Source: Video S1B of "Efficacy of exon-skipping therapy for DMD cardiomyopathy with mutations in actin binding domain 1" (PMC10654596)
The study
The authors make heart muscle cells (cardiomyocytes) from human induced pluripotent stem cells, either wild-type or with deletions in the dystrophin gene DMD, and compare their proteins, gene expression, voltage and calcium signals.

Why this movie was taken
It is part of the basic description of the reporter line, before the disease lines are compared. The cells are wild-type for DMD, at day 50 of differentiation, grown as a monolayer. They carry two genetically encoded indicators in the AAVS1 locus: ASAP2s (green, voltage) and R-CaMP1.07 (red, brighter when intracellular calcium rises). Only the red calcium channel is shown, as a single panel with black side borders; a companion movie shows voltage. The methods describe imaging of such sheets by fluorescence microscopy at 37°C in Tyrode's solution, at 60 Hz for 12 s per region; whether this file plays in real time, and whether these cells were electrically paced, is not stated. No clock or scale bar is printed.

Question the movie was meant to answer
Does the red indicator report changes in calcium in these cells, and if so, how do they look over time and across the field?

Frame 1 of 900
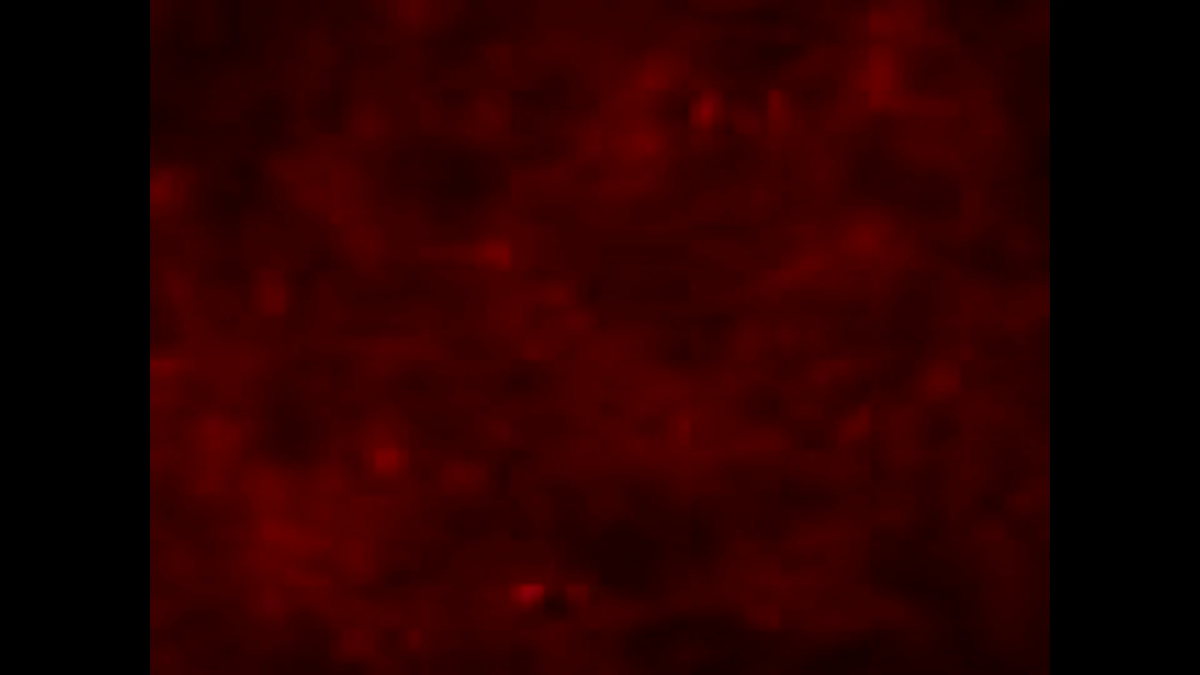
This is a sheet of human iPSC-derived cardiomyocytes, wild-type for dystrophin, that carries its own calcium reporter. In such cells, an action potential opens L-type calcium channels. The calcium that enters triggers further release from the sarcoplasmic reticulum through ryanodine receptors, and SERCA refills that store [PMC3069979]; the sodium-calcium exchanger exports the rest, so the myofilaments contract and then relax. Gap junctions normally pass excitation between neighbours, so a well-coupled sheet should fire nearly as one. R-CaMP1.07 brightens when calcium binds its calmodulin domain, so the movie tests whether each beat produces a readable transient, and whether cells across the field share it.

At this moment the cells glow unevenly with R-CaMP fluorescence, and one frame cannot tell whether they are resting or in the middle of a transient. A broad patch toward the lower left is nearly as bright as some of the compact spots scattered through the sheet, other broad patches are weaker, and some areas are nearly dark. These differences probably reflect indicator amount, cell thickness or overlap, local calcium, and perhaps a few rounded cells or debris, since cell borders are not resolved. Only a change over time will show which part of this signal is calcium.

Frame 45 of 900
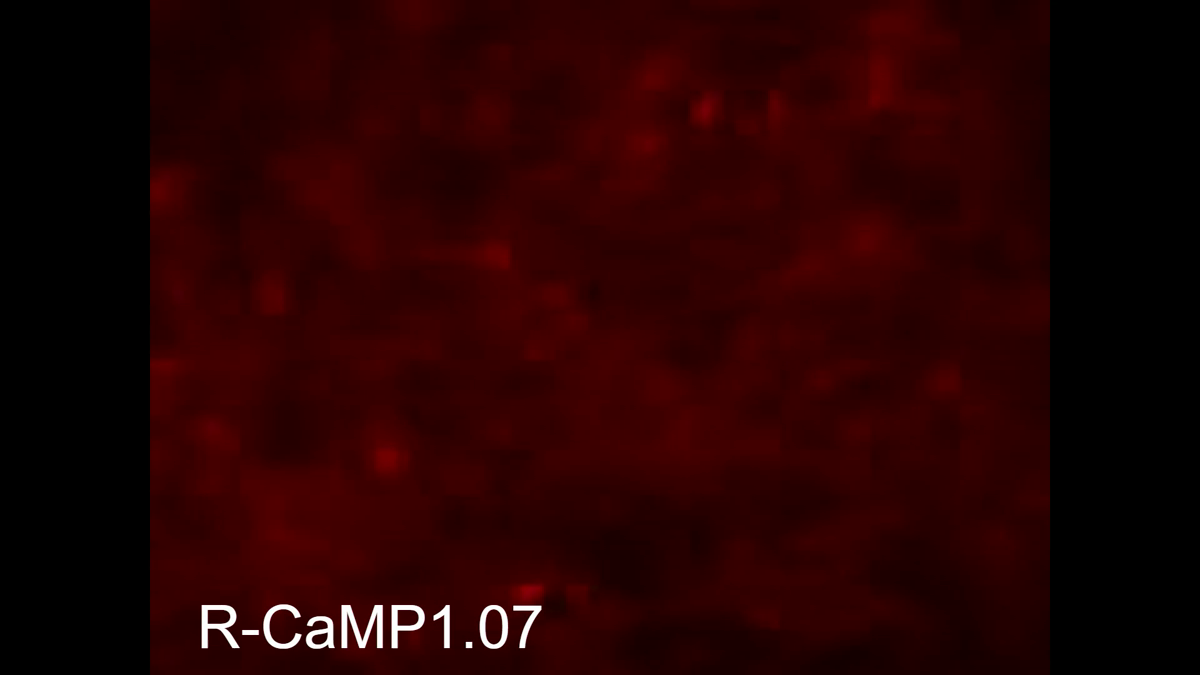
The cardiomyocytes are finishing the rise of a beat that began before the movie started, and then turn to clearing its calcium. R-CaMP fluorescence climbs by about 5% across the sheet to a rounded crest near frame 17, then falls smoothly, and by frame 45 it has lost about 15% of its crest brightness. At the crest, calcium release and removal roughly balance; afterwards SERCA and the sodium-calcium exchanger probably dominate, with slow release of calcium from the indicator adding its own lag. The first frame was therefore near the top of a transient, not at rest.

The lower-left patch, the centre and the far side crest within a few frames of each other, and no front crosses the sheet. The patch loses most. The compact spots lose about as much light as the average of the sheet, but they start brighter and so fade proportionally less. They look like a steady bright excess with the sheet's changing signal laid over it. The rise and fall in succession already argue against bleaching alone, but a fresh upstroke would be a stronger test.

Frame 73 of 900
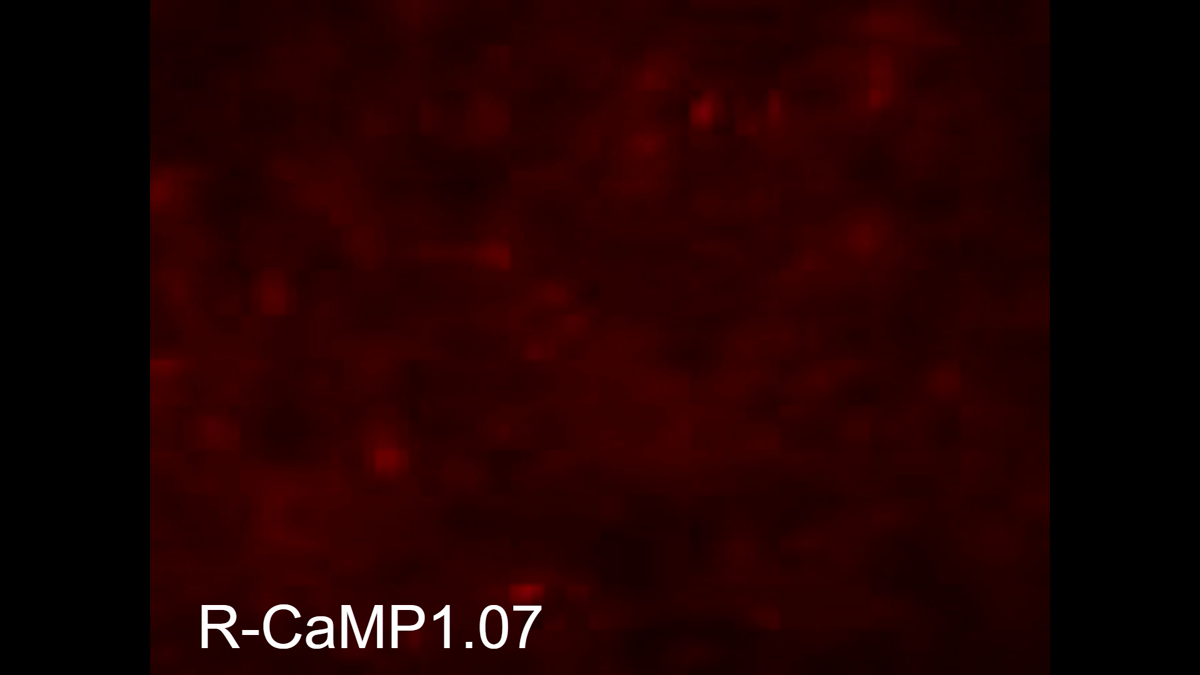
The cardiomyocytes are still lowering their cytosolic calcium and have not fired again. R-CaMP fluorescence keeps sinking across the whole sheet, a further 13% or so since frame 45, with no upstroke anywhere, so the cells are moving down the later part of the same transient toward diastole. In cardiomyocytes generally, SERCA and the sodium-calcium exchanger remove calcium more slowly as less of it remains, and the indicator's own unbinding stretches the tail further. The decay time cannot be read in seconds, because 900 frames do not match 12 s at 60 Hz.

The lower-left patch loses most, and no region recovers or lags clearly behind, which fits a shared decline. The compact spots dim too, by roughly as much as the sheet around them, but they remain well above it and so stand out more. This supports a split between a calcium signal that changes over the whole sheet and a steady extra brightness in the spots. Without a fresh upstroke, some slow bleaching under the decline remains possible.

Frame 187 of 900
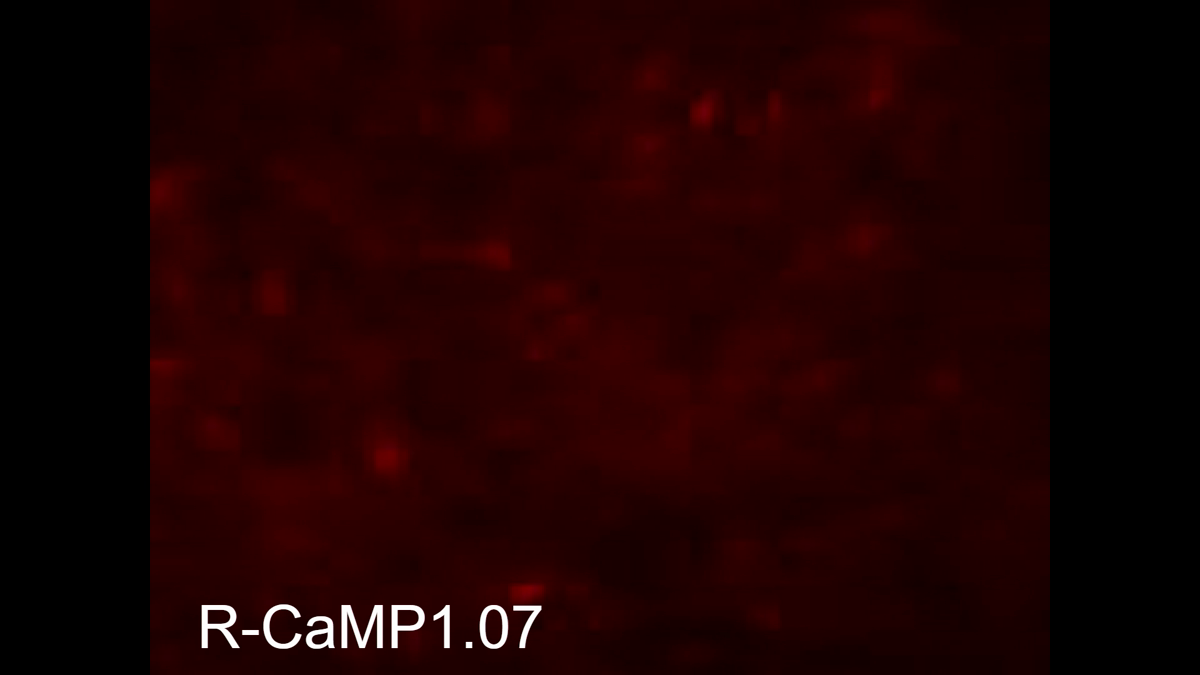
The cardiomyocytes complete their calcium clearance and settle into diastole. R-CaMP fluorescence sinks a further 10% across the sheet, most of it early in this interval, then is almost flat, and no region brightens. In resting cardiomyocytes generally, L-type channels are closed, ryanodine receptors leak only slightly, and SERCA and the sodium-calcium exchanger balance that leak, so cytosolic calcium settles at a low, steady level while the store is ready for the next beat.

This levelling off fits the end of a transient better than bleaching at a constant rate. The compact spots persist in place; they lose about as much light as the sheet does, only a small share of their own brightness, so they still look like a bright fixed source, debris or non-cycling cells, seen together with cycling ones. No patch fires on its own during the flat phase, which argues against large spontaneous calcium waves here, but sparks would be too small to resolve. Whether the cells await a pacemaker or a stimulus cannot be told.

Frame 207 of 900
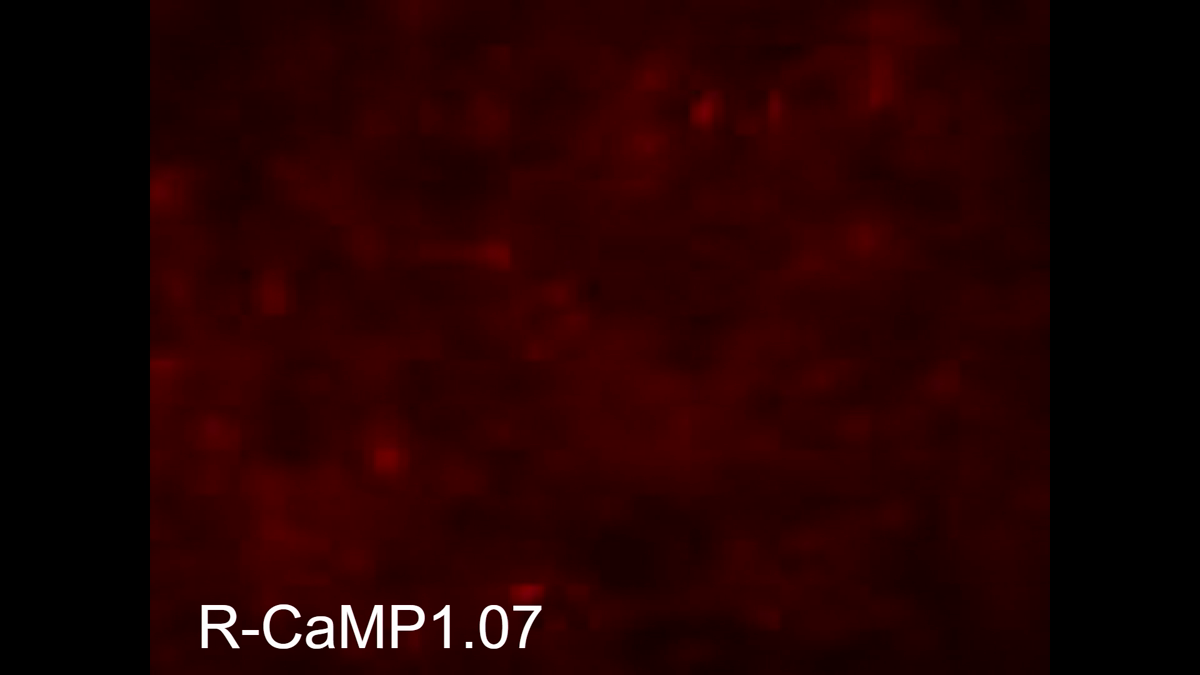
The cardiomyocytes start a new beat. R-CaMP fluorescence stays flat until about frame 199, then rises steeply across the sheet, gaining about 16% by frame 207. In cardiomyocytes generally, this early phase is L-type calcium entry triggering ryanodine receptors to empty the store faster than SERCA can refill it. The cells are on the steep part of the upstroke and show no sign of a crest yet.

The lower-left patch gains the most light, but the far side brightens by nearly the same proportion, about a quarter of its resting level, and the regions leave baseline within about two frames of each other. The patch therefore looks as if it leads because its signal is larger, not because its cells fire first, and no travelling front is resolved. Bleaching cannot make a signal recover, so the earlier decline was mostly calcium clearance. The compact spots brighten along with the sheet, by about as much as its average, but this is a small share of their own brightness, so a brighter lamp, which would lift every part in proportion, explains the rise poorly.

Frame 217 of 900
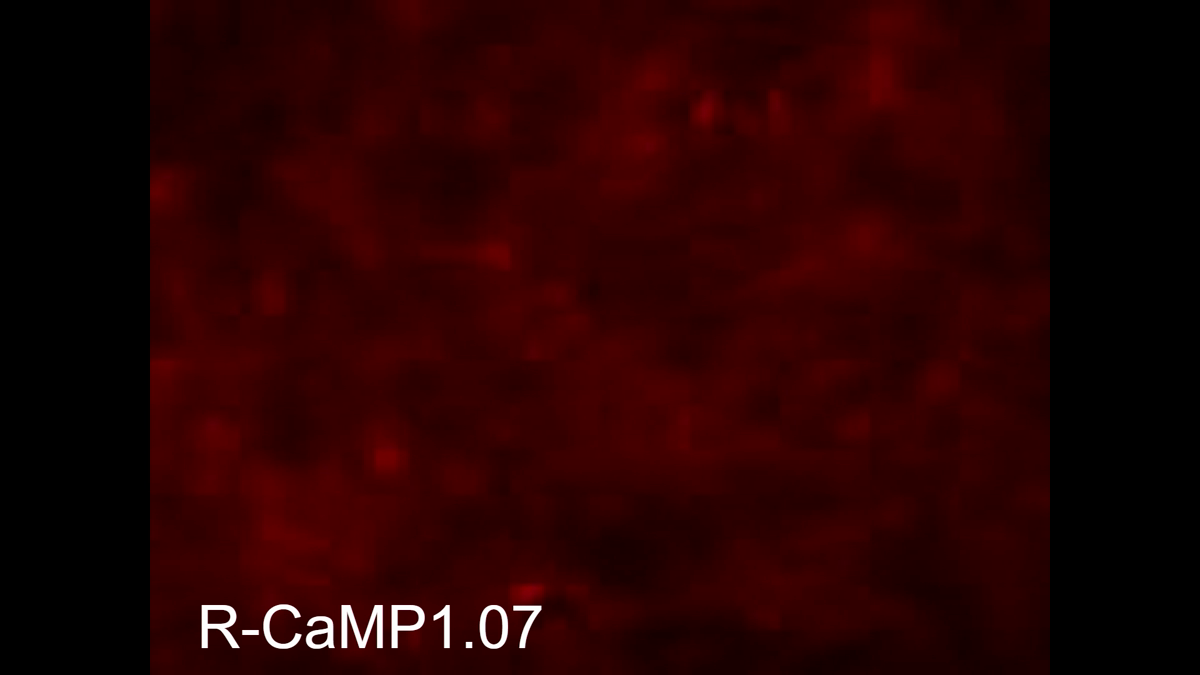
The cardiomyocytes have fired together, and their cytosolic calcium is still climbing across the sheet. R-CaMP fluorescence has about doubled the gain it had at frame 207, in the lower-left patch, the centre and the far side alike. The climb stays nearly even and slackens only slightly, so calcium entry and ryanodine-receptor release probably still exceed uptake by SERCA well. The indicator's own binding lag also shapes this rise.

This recovery confirms that bleaching was not the main cause of the earlier decline: the signal follows a reversible change, as calcium would. Because distant regions rise together with no resolved front, gap-junction coupling probably spreads the excitation faster than this sampling can follow, though a field-wide stimulus would look alike. The lower-left patch's apparent lead again reflects a larger signal rather than earlier firing. The compact spots rise in step with the cells around them, proportionally less because of their high starting brightness.

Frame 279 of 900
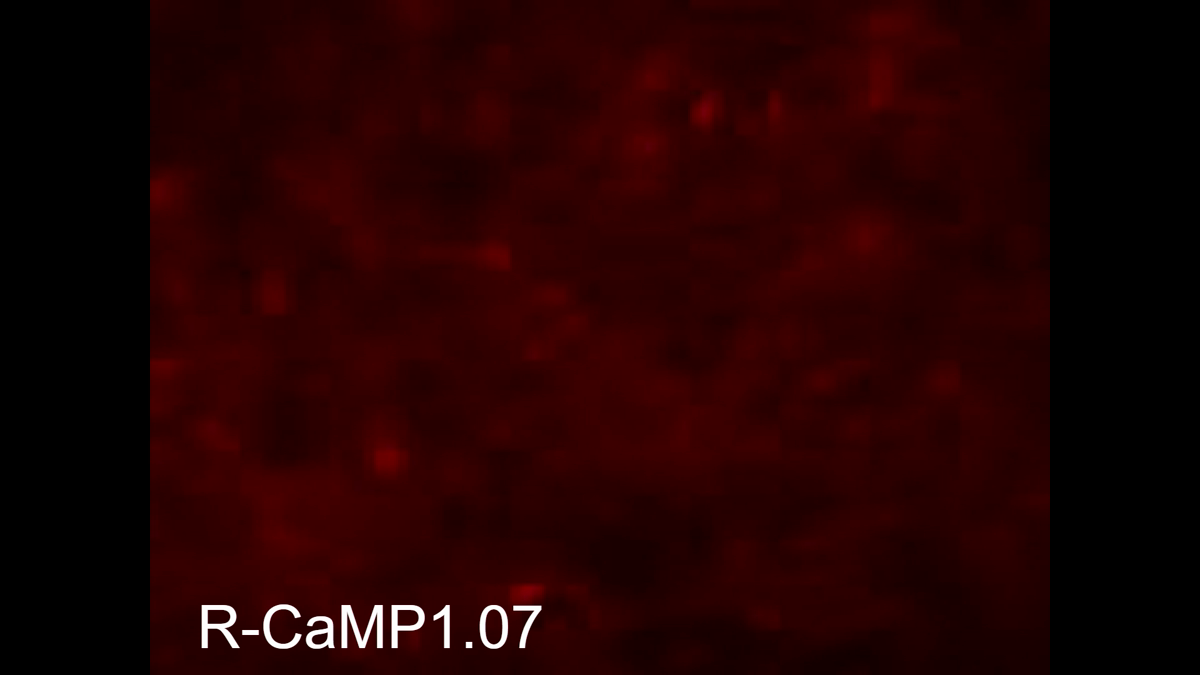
The cardiomyocytes reach the peak of this beat and then clear calcium. R-CaMP fluorescence climbs by another tenth or so to a rounded crest near frame 235, some 36 frames after the upstroke began, then falls steadily across the sheet. By frame 279 about two thirds of the transient has gone. At the crest, release through the ryanodine receptors and calcium removal roughly match; afterwards SERCA and the sodium-calcium exchanger probably dominate as the receptors close and the membrane repolarises.

Half of the signal is gained within about 12 frames of onset but takes about 33 frames to lose after the crest. This is the usual fast-up, slow-down shape of a cardiac transient, though slow unbinding of calcium from the indicator probably stretches it. The lower-left patch, the centre and the far side crest within about two frames of each other and fade together, which supports a larger signal in that patch rather than earlier firing. The compact spots crest and fade too, keeping a roughly constant excess over their surroundings.

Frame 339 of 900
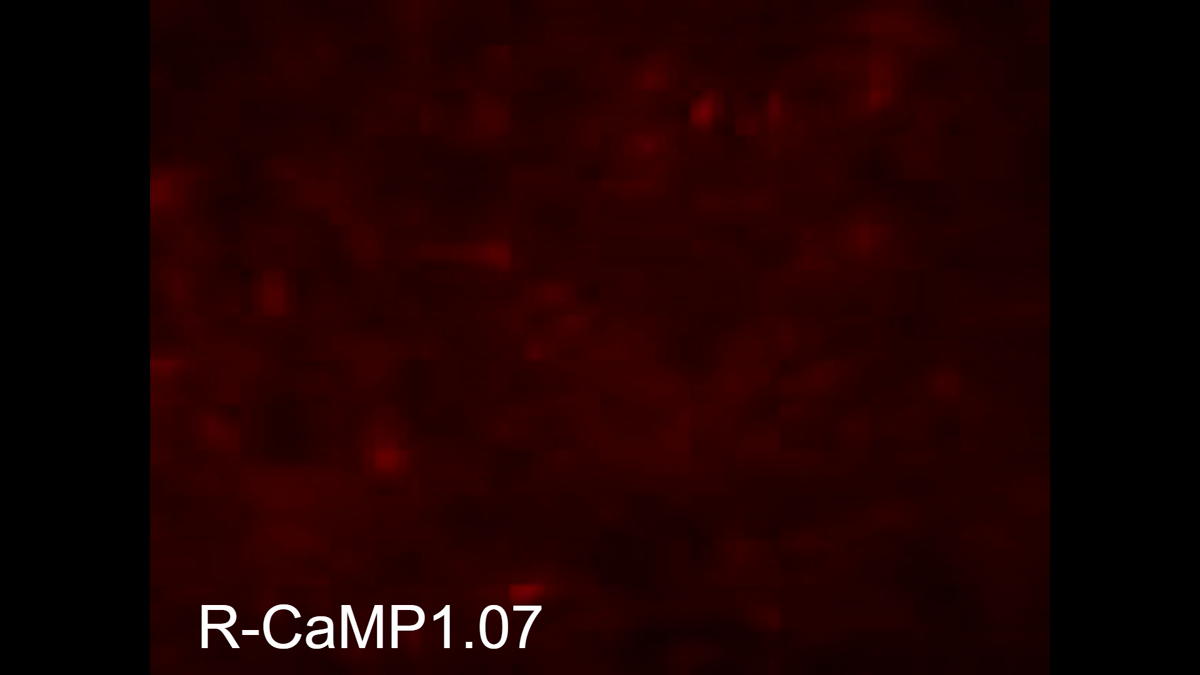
The cardiomyocytes have almost cleared the calcium of this beat and are approaching diastole without firing again. R-CaMP fluorescence sinks smoothly across the sheet to within a few per cent of its earlier resting level, as SERCA and the sodium-calcium exchanger probably return calcium to the store and to the outside. The fall from the crest has now lasted about 100 frames, against about 36 for the rise, so recovery is nearly three times slower than release whatever the playback speed. Part of that slowness probably belongs to the indicator: in neurons, R-CaMP1.07 signals after a single spike rose over about 110 ms and decayed over about 920 ms [PMC3393713].

No shoulder or second rise interrupts the decline, so there is no visible sign of the extra calcium release that can accompany afterdepolarisations in cardiomyocytes. The lower-left patch loses the most but falls along with the rest, as expected if its signal is simply larger. The compact spots lose light as well but, being brighter, stand out again as the sheet dims, much as they did in the tail of the first transient.

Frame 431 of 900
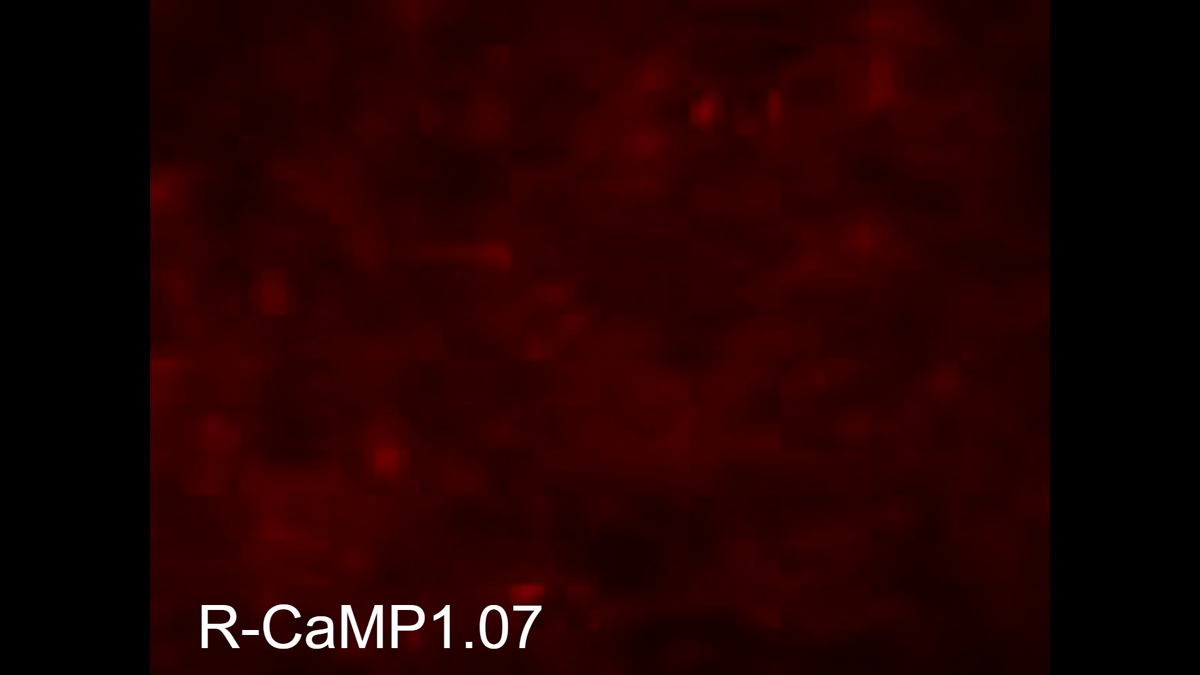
The cardiomyocytes have completed a full cycle, passing through diastole and starting a second upstroke. R-CaMP fluorescence slips slightly further, then stays low and almost flat to about frame 421, as expected if calcium uptake and export have caught up with leak. It turns up near frame 423, and by frame 431 it has already gained over a third of the previous beat's amplitude, so calcium release has resumed across the sheet.

The two upstrokes begin about 223 frames apart. A regular rhythm would place the earlier crest near frame 12, close to the crest seen at about frame 17. Spontaneous pacemaking or pacing could set this interval. The lower-left patch again gains the most light, but the far side rises by a similar proportion and within about two frames of it, so no leading region is resolved. The compact spots brighten with the sheet, proportionally less. The repeated pattern points to lasting local differences in indicator amount, cell thickness or calcium release.

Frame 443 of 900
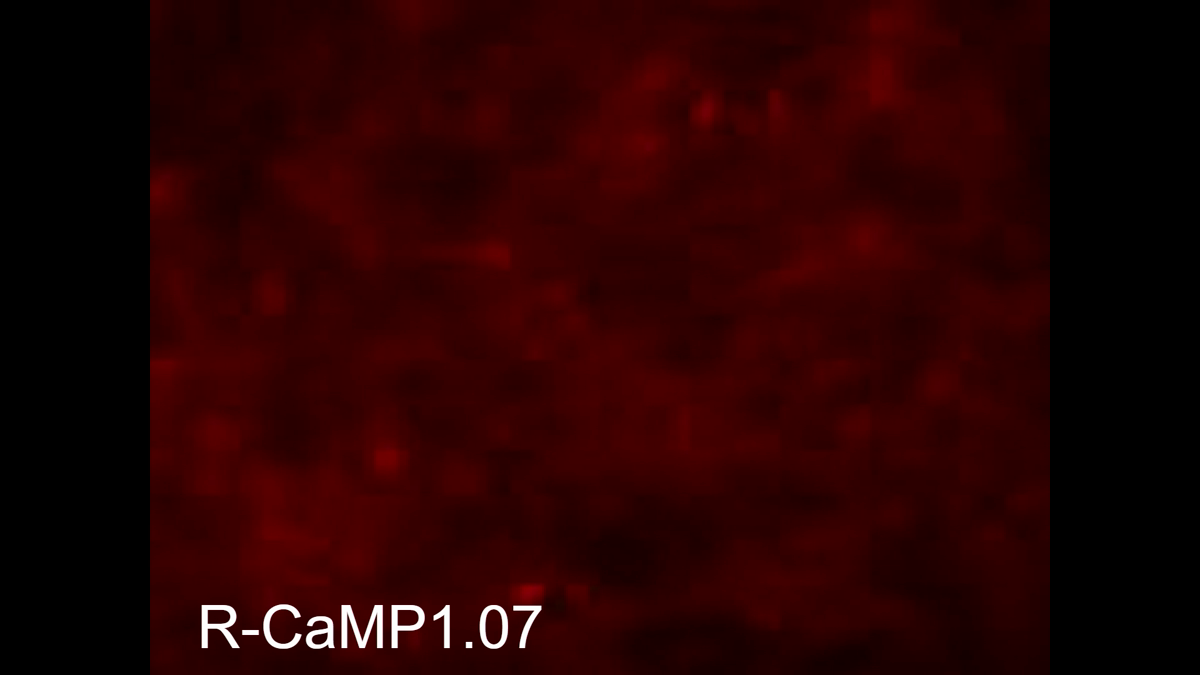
The cardiomyocytes are carrying this second beat up towards its peak. R-CaMP fluorescence rises at a nearly constant pace in the lower-left patch, the centre and the far side together, adding over a third of a full transient in this short interval, and no region has begun to fall. Calcium entry and release therefore probably still outpace SERCA and the sodium-calcium exchanger comfortably, with the indicator's binding lag smoothing the climb.

If this beat follows the timing of the first, its crest is due near frame 459, so the cells are a little over halfway up the rise. The store has evidently refilled enough during diastole to support another sheet-wide release. The shared climb again fits well-coupled cells, or a common stimulus. The compact spots rise too but stand out less, because the cells around them gain more in proportion.

